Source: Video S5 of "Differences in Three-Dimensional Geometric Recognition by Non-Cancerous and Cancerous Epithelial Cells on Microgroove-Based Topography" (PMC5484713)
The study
The authors seed non-cancerous and cancerous human cell lines on fibronectin-coated PDMS (silicone) carrying microgrooves 100 µm wide and 40 µm high, film them, and measure speed and persistence (distance travelled before turning by more than 90 degrees) on flat surfaces and at the groove walls.

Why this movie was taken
It is one of a set showing different cell lines on the same kind of topography. This one shows RWPE2, a cancerous prostate epithelial line, compared in the paper with the non-cancerous line RWPE1. No drug treatment is stated. Single panel, transmitted light, 10x, no fluorescent marker. The long dark horizontal lines are probably the groove walls; the frames do not label which bands are groove floor and which are top plateau. One image every 5 min, 132 frames, about 660 min; filming began some hours after seeding. No clock or scale bar is visible in the supplied frames.

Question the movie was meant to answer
How do RWPE2 cells move and change shape on this surface, and what do they do when they meet a wall?

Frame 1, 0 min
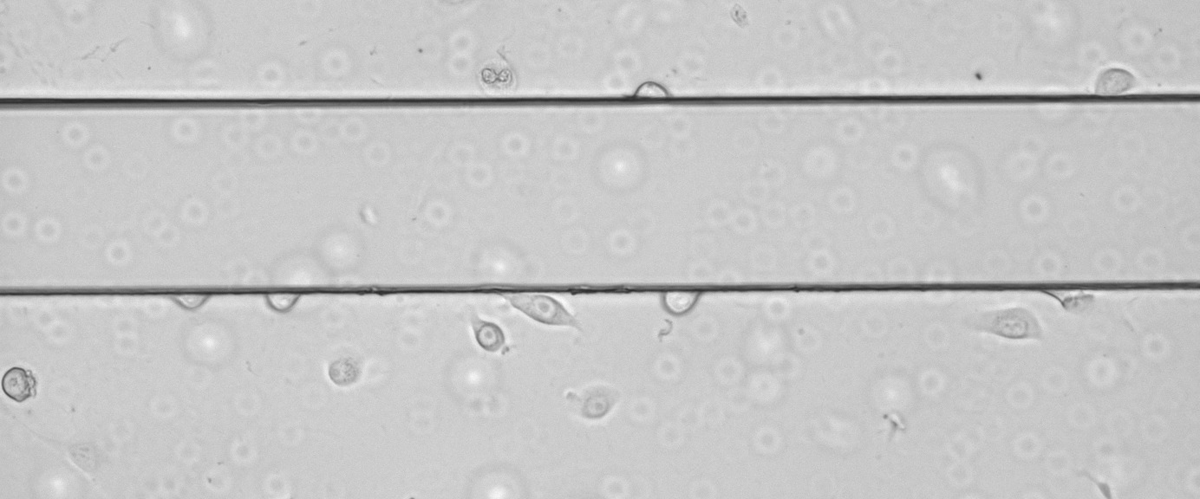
RWPE2 cells are prostate epithelial cells that, in other work, were derived from RWPE1 by Ki-Ras transformation, a change that commonly loosens cell-cell cohesion and favours solitary migration. On fibronectin, such cells grip through integrins, push out an actin-driven front and retract the rear by actomyosin contraction. A 40 µm wall is taller than a spread cell, so on contact a cell must turn back, follow the wall or climb it. The experiment asks which it does, and whether the wall makes its movement faster or more persistent.

The population is now sparse and mostly single, so walls should matter more than neighbours. Its adhesion states are mixed: some cells remain rounded, while others have spread into spindles with a visible nucleus and tapered ends, suggesting a polarised, migratory shape. One spindle cell already touches the lower wall with one tip. Several others sit against the walls as smooth domes, probably attached to the wall face but poorly flattened. In-focus cells occupy the two outer bands, leaving the middle one almost empty; the domes bulge into those outer bands, which may therefore be groove floors, though this is unconfirmed. One frame cannot show which cells are moving or where they are heading.

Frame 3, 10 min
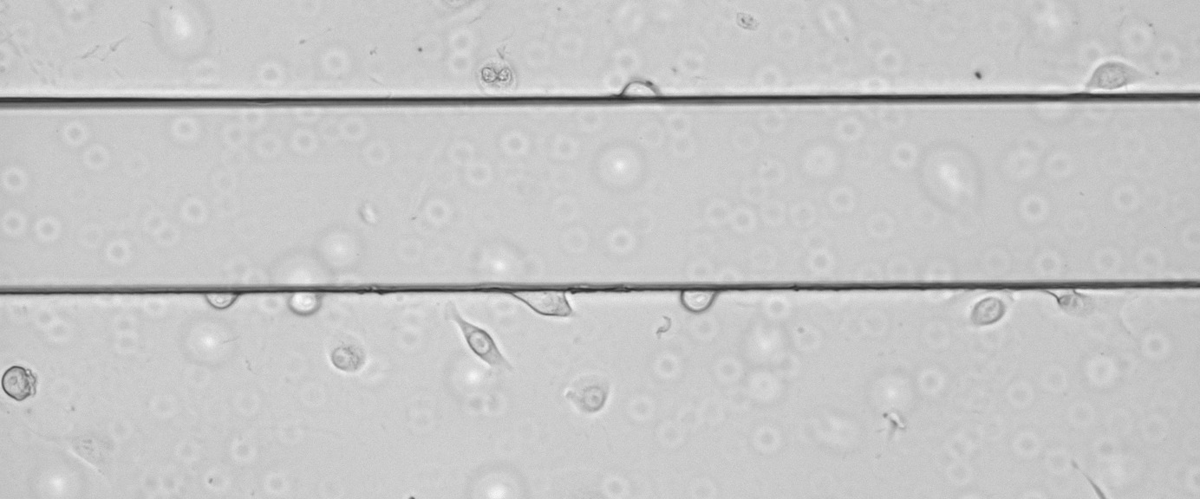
RWPE2 cells in contact with a wall are crawling along it, so the smooth domes noted earlier are motile cells rather than passive attachments. The three domes on the lower wall slide the same way by very roughly 10 to 15 µm, while the dome on the upper wall shifts the opposite way, which argues against stage or fluid drift. The leftmost lower dome loses its broad skirts and its neighbour rounds up, suggesting they move with little spread lamella, probably on limited adhesion and cortical contraction.

The spindle that touched the lower wall has drawn its body flush against it, as if its anchored tip pulled the rest in. Its neighbour stretches from compact to spindle, extending a tip toward the wall, while a spread cell farther along contracts to an oval and nears the wall. No cell visibly climbs over.

The 5 min image merely repeats the first one, so the apparent pause and the sudden shift of every cell say nothing about their biology; this movement took one 10 min step.

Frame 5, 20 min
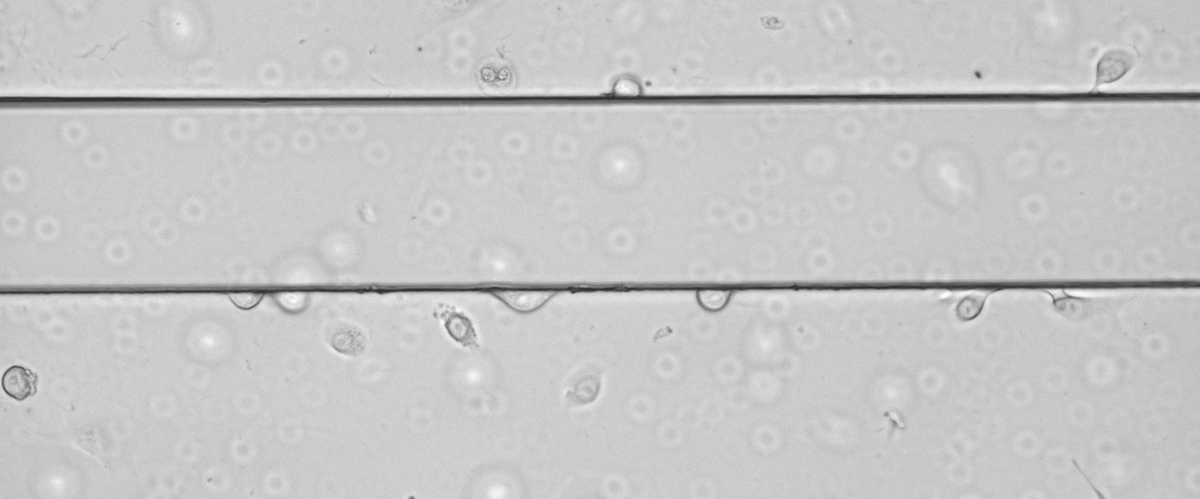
RWPE2 cells at a wall are now either sliding along it or pulling away. On the lower wall, the two left domes converge until they nearly touch, while the third moves on by about 8 µm (taking the band as 100 µm). Opposite headings on one face argue that each cell sets its own polarity. The flush spindle loses its blunt corner and shifts as a broad dome, consistent with rear release and contraction.

At the upper wall, the cell farthest along lifts its body off while its tail stays anchored, becoming a teardrop. This suggests that wall contact is reversible. The oval cell near the lower wall is also tethered to it by a thin process as its body shifts along the groove.

The free spindle withdraws both tips into a compact, beaded body, probably through contractile collapse with blebbing or retraction remnants; one frame cannot separate this from early death. No cell crosses a wall. Motion again appears only at the second frame, suggesting duplicated images and an effective interval near 10 min.

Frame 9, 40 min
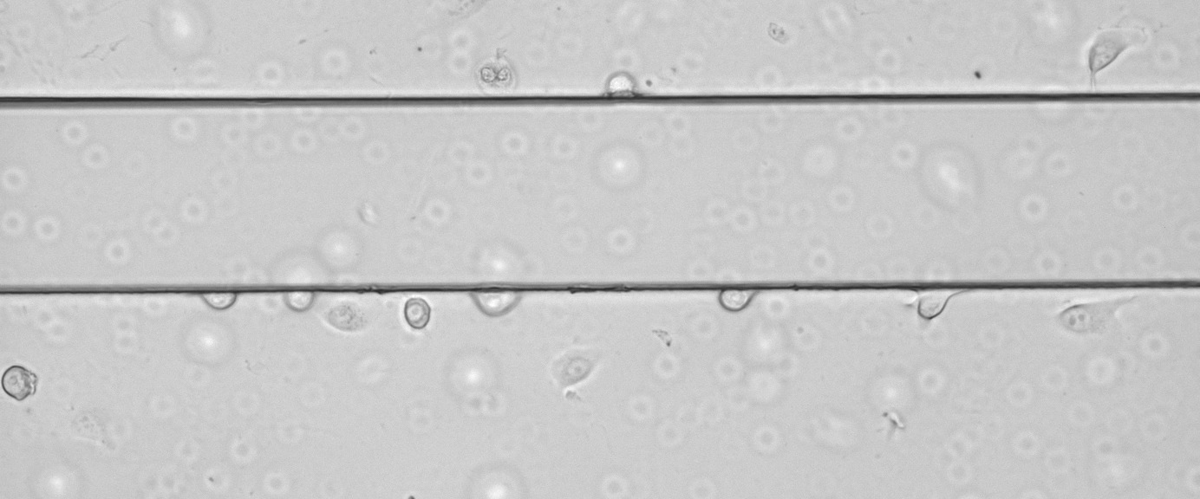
RWPE2 cells keep travelling along the walls, and a head-on meeting does not hold them at the meeting point. The two converging domes overlap by 30 min and are well apart by 40 min. At overlap the sharper cell already lies beyond the blurrier one, so they are at different heights on the wall face. Steady speeds would fit passing, with about 38 and 28 µm covered, but the sharper cell is again on its original side at 40 min, which would fit a rebound; identity cannot be settled. Weak contact inhibition or enough vertical room would allow passing.

The tethered oval cell slides about 20 µm and settles against the wall, its process trailing. At the upper wall, the teardrop instead opens a broad lamella away from its anchored tail, clearer polarisation for departure, and the cell farthest along the lower wall spreads onto the flat surface. Wall contact thus works both ways.

The beaded cell becomes smooth and round yet shifts about 25 µm, weakening the early-death reading and favouring reversible de-adhesion with contractile, possibly amoeboid movement. No cell crosses a wall.

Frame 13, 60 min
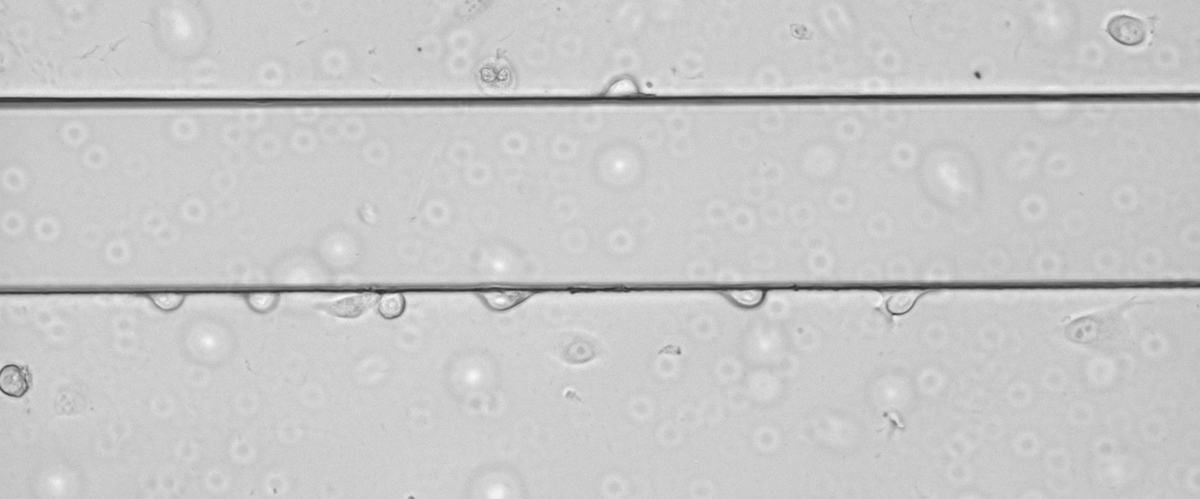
RWPE2 cells are now completing both arrivals and departures, which strengthens the view that wall contact is a reversible adhesion. At the upper wall, the teardrop cell has freed its tail by 50 min. It then collapses its lamella into a compact oval with short retraction fibres, roughly 15 µm farther off, so release probably relieved tension and stalled its polarity. Conversely, the smooth round cell by the lower wall makes a narrow link to the wall by 50 min and draws in against it, as if reeled in. The granular spread cell also closes on the wall and elongates along it, its tip reaching this newcomer.

Wall-guided movement is not one-way. The leftmost dome keeps going, about 27 µm, while the second stalls beside the granular cell until 50 min, then follows it by about 20 µm. That neighbour may have prompted the reversal, though spontaneous repolarisation is equally possible. The tethered cell advances about 16 µm, still trailing its process, and a free cell leaves a tail remnant behind. No cell crosses a wall.

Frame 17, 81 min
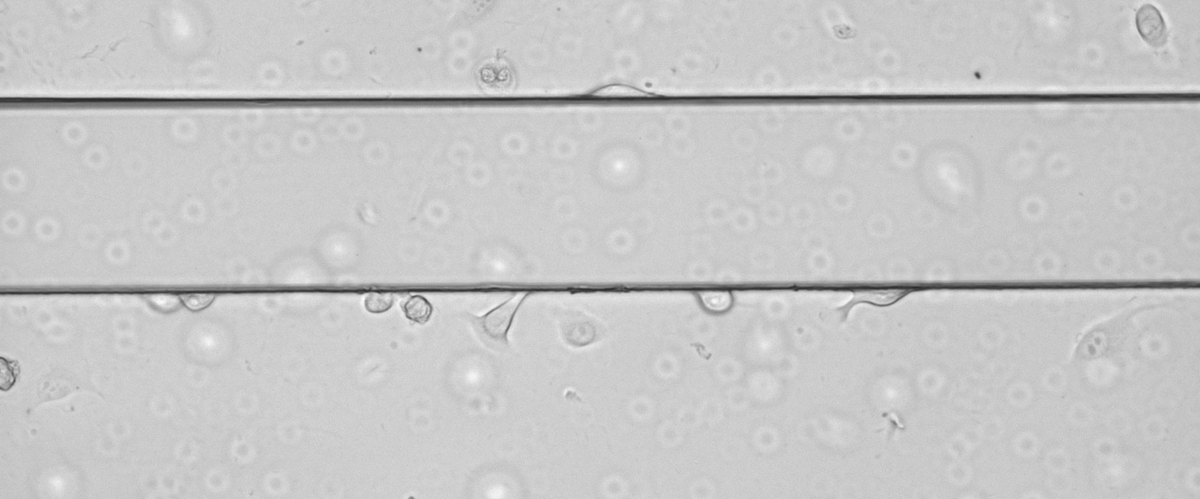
RWPE2 cells now switch quickly between spreading on the wall and letting go of it, so wall adhesion looks cyclical. The upper-wall dome flattens into a long, low profile with drawn-out ends, probably by forming new attachments along the wall face. On the lower wall, a broad dome gathers into a drop on a narrow neck by 71 min. By 81 min it has fanned onto the flat surface while still tethered, suggesting rear-anchored departure led by a new front. Another dome widens, then rounds while shifting about 17 µm, as in a spread-and-contract crawling cycle.

The leftmost dome turns back after 71 min, toward its follower, which advances about 35 µm until the two touch. This reversal is not a retreat from contact. The granular cell retracts and rounds while its neighbour becomes beaded again. Contact may have prompted both changes, a possible repulsion, but the two shift the same way along the wall by about 15 µm and only a small gap opens between them, so spontaneous contraction is equally possible.

A spread cell approaches the wall by about 10 µm, while another moves away, trailing a long tail. No cell crosses a wall.

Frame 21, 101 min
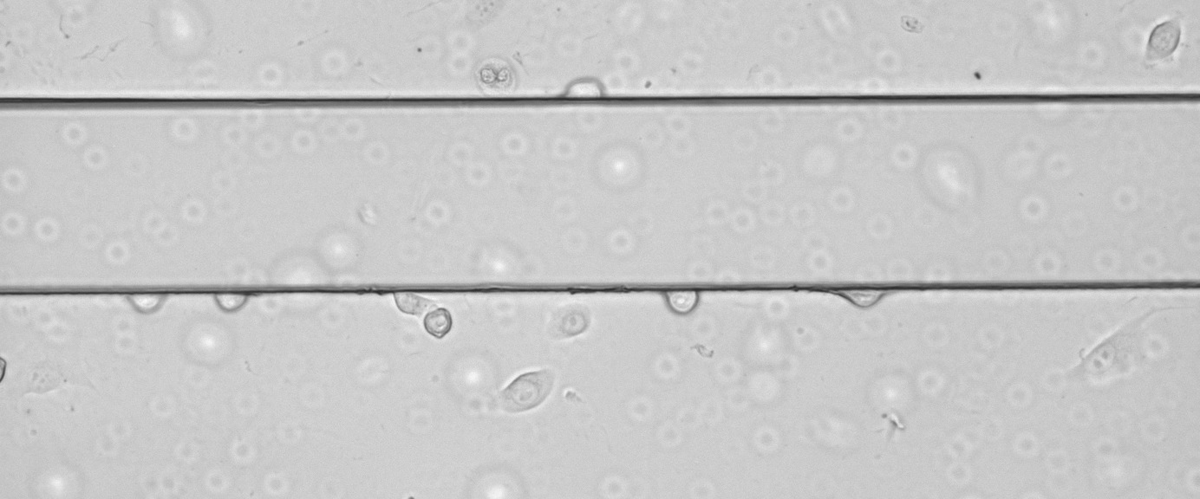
RWPE2 cells now finish a departure from the wall, as expected for reversible adhesion. The fan-shaped tethered cell is free by 91 min, rounded about 25 µm farther onto the flat surface. By 101 min it has moved roughly 16 µm more and become a pointed oval. Rear release probably let contractile tension collapse the front before polarity was rebuilt.

The flattened upper-wall dome shortens from its far end while its leading end holds, then creeps on, which supports a spread-and-contract cycle. Farther along the lower wall, a cell first lengthens its process over the floor, then replaces it with a thin extension along the wall, as if wall adhesion won; a neighbouring dome slides about 18 µm.

The two left domes overlap at 91 min and are about 44 µm apart at 101 min. Their prior headings favour passing, but rebound remains possible. The granular cell re-spreads and stays against the beaded cell as that moves about 13 µm, weakening the contact-repulsion idea. No cell crosses a wall.

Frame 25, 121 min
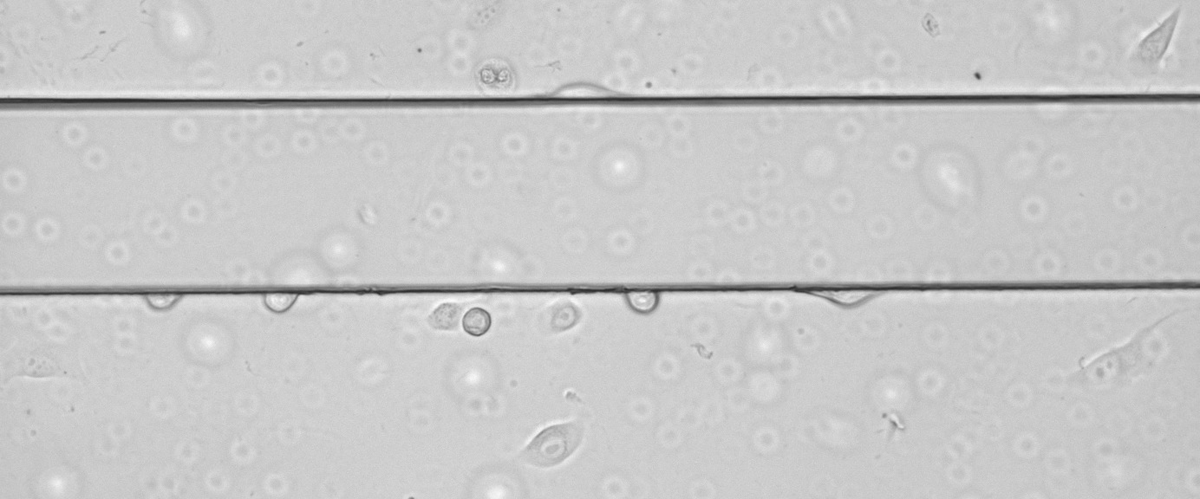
RWPE2 cells keep trading one kind of attachment for another, and a pair now leaves the wall in company. By 111 min the granular cell has come off the wall face. It then stays beside the beaded cell as both shift about 20 µm the same way, which further weakens the contact-repulsion idea and suggests weak adhesion or following. The beaded cell loses its last bulge and is smooth and round, consistent with blebs being retracted.

The upper-wall dome flattens again with little net movement, so a spreading phase need not advance the cell. Farther along the lower wall, a cell draws its body about 10 µm into its thin wall extension, as if pulling on that anchored end. The next dome slides about 20 µm while staying compact. Of the two left domes, the leading one advances about 26 µm; the other pauses, then turns to follow.

A free cell broadens, then tapers, crossing over 30 µm of flat surface, so efficient migration does not require a wall. No cell crosses one.

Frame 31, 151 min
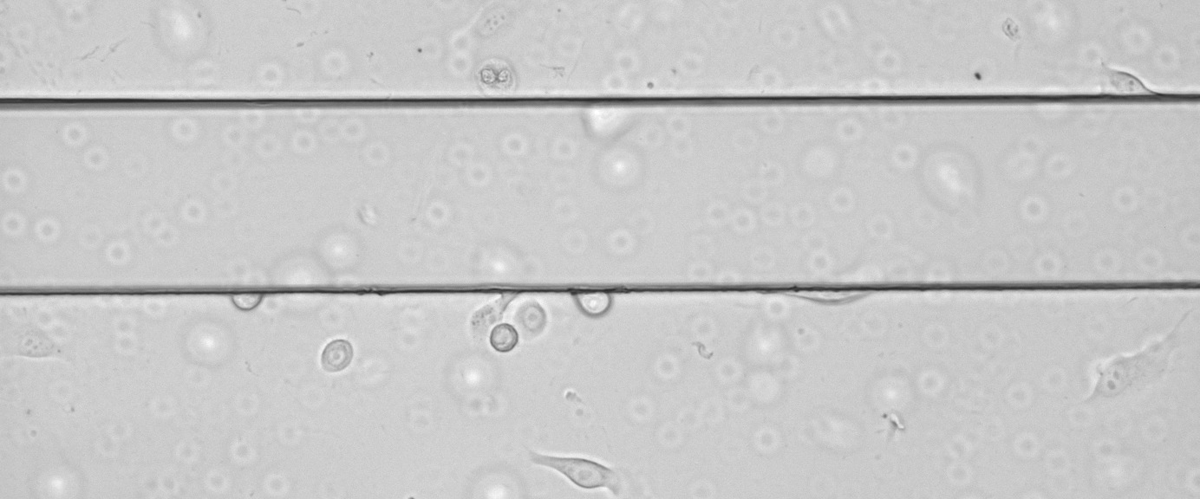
One RWPE2 cell now climbs over a wall, the first crossing seen. The upper-wall dome stays low and flattened until 136 min, straddles the edge by 141 min, and lies wholly on the middle-band side by 151 min. Its sharp loss of focus there implies a change of height, supporting the reading that the middle band is a raised plateau and the outer bands are floors. The long spreading phase earlier judged unproductive may have built upward grip, with a new front then pulling the body over; a purely loosened, rounded cell is not excluded.

A second cell has started to reach over the opposite edge. As the long, flat cell on the lower wall thins out, a faint, blurred patch appears beside it on the plateau from about 131 min and strengthens through 151 min, probably a lamella spread over the top.

Other cells still arrive or leave. A spindle on the upper floor rounds by 131 min, then anchors and flattens against the wall. The leading left dome detaches by 131 min and moves about 40 µm out, while its follower keeps sliding about 45 µm. The granular cell reattaches to the wall by a process at 151 min as an oval neighbour closes in, so the pair becomes a loose trio.

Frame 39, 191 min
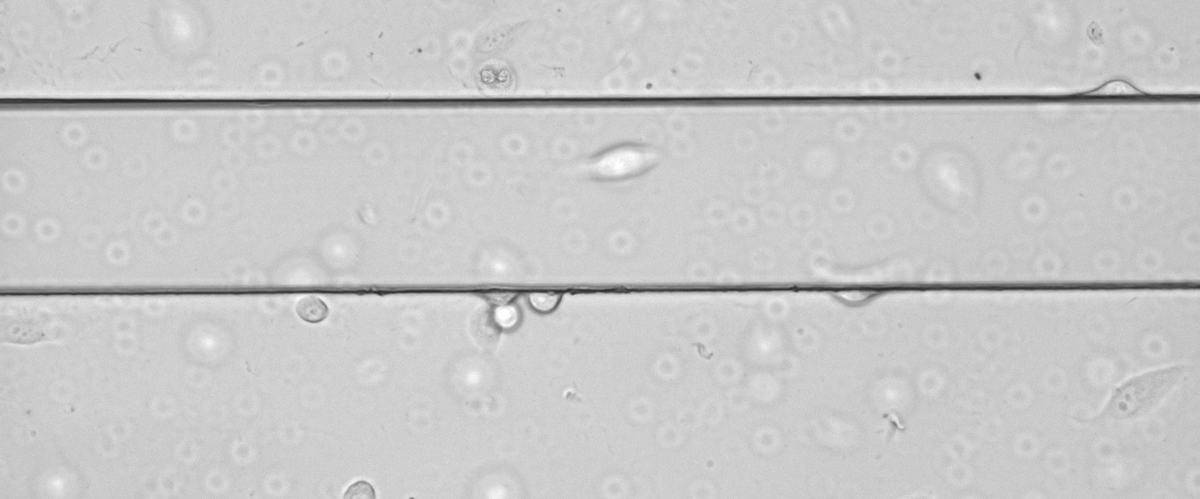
RWPE2 cells can use the plateau as well as the groove floor: the cell that climbed over the upper wall now re-polarises there. It peels off the edge by 166 min, draws out into an oblique spindle by 171 min, and by 191 min lies nearly parallel to the grooves, its centre about 32 µm from the wall. This favours an active, adhesive crossing over loose drifting.

The second climber enlarges its hold on the opposite edge. Its blurred plateau part, already present while the cell lay flat on the lower wall, keeps broadening, and by 181 min the floor part has contracted into a dome beneath it. Spreading onto the top therefore precedes any transfer of the body, and contraction on the floor side has not yet pulled it over.

The trio instead gathers at the wall. The granular cell thickens its tether, and by 186 min the round cell is about 12 µm closer, probably pulled in or riding over neighbours, while the next dome slides about 26 µm toward them. The left follower slides about 35 µm, then detaches. Its former leader stays compact yet covers roughly 75 µm of floor, supporting fast, possibly amoeboid migration without wall guidance.

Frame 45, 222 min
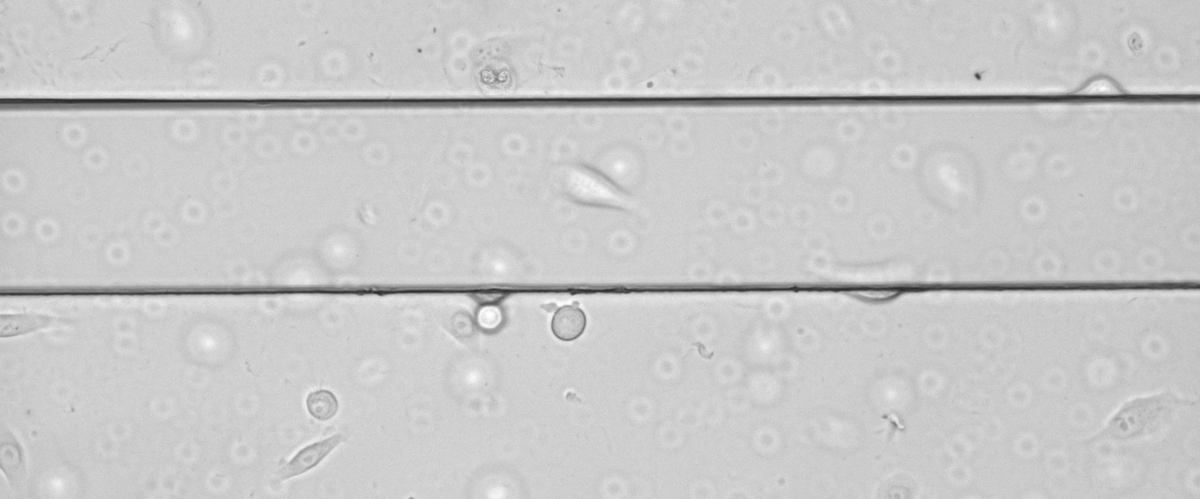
RWPE2 cells change migration form within minutes on the floor, so the compact state is a phase rather than a fixed mode. The former left leader opens into a spindle by 202 min and turns back toward the wall, covering about 30 µm, while its old follower stays rounded and moves about 50 µm outward, briefly pointed toward the wall at 202 min, perhaps as its last rear attachments release.

The dome beside the trio detaches by 202 min and rounds up about 18 µm away; at 222 min it puts out small irregular projections, probably blebs or early protrusions. Retreat before division could also explain its roundness, but no division is seen.

The cell that climbed becomes a broad-ended, tailed teardrop about 14 µm farther from the upper wall, so it keeps rebuilding polarity on the plateau. The second climber instead flattens and slides about 10 µm along the edge, its blurred plateau part no longer growing: straddling does not guarantee crossing. The trio stays tethered at the wall.

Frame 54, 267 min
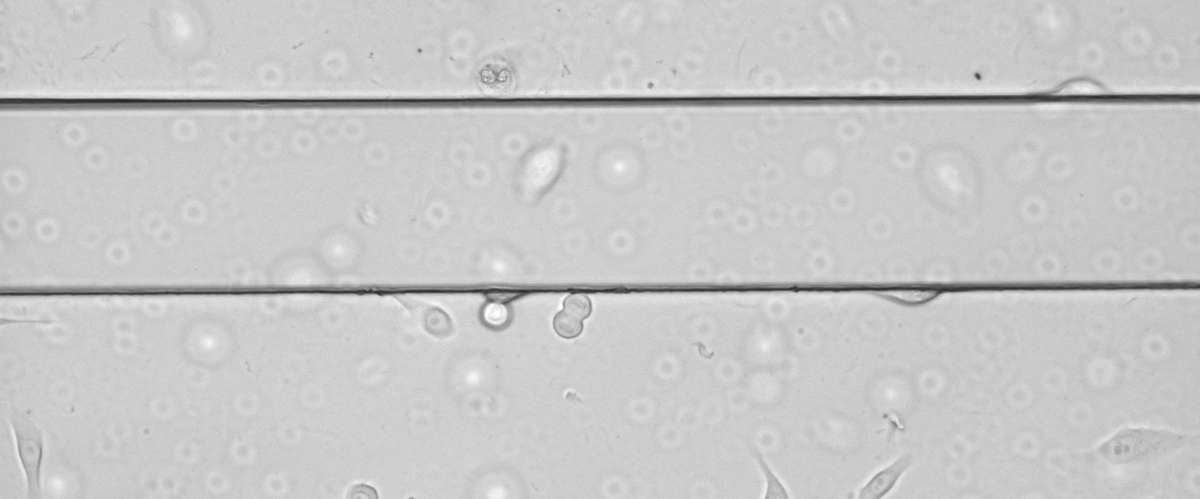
One RWPE2 cell divides beside the wall. The dome that detached by 202 min loses its small projections by 232 min, stays a smooth sphere through 252 min, and by 262 min is cleaved into two touching, nearly equal daughters. This confirms the retreat-before-division reading: the cell released most of its wall adhesion for mitotic rounding, after which an actomyosin ring probably drove the furrow. One daughter already lies next to the wall.

The second apparent climber's blurred plateau part disappears by 252 min as the cell slides about 20 µm along the groove side, so this climb was probably aborted. The cell that did cross withdraws its tail by 252 min, then re-elongates on a new axis about 30 µm away, another polarity reset. In the trio, the oval neighbour moves about 13 µm off and attaches a thin process to the wall by 262 min, consistent with loose cohesion. The former left leader rounds up again by 232 min.

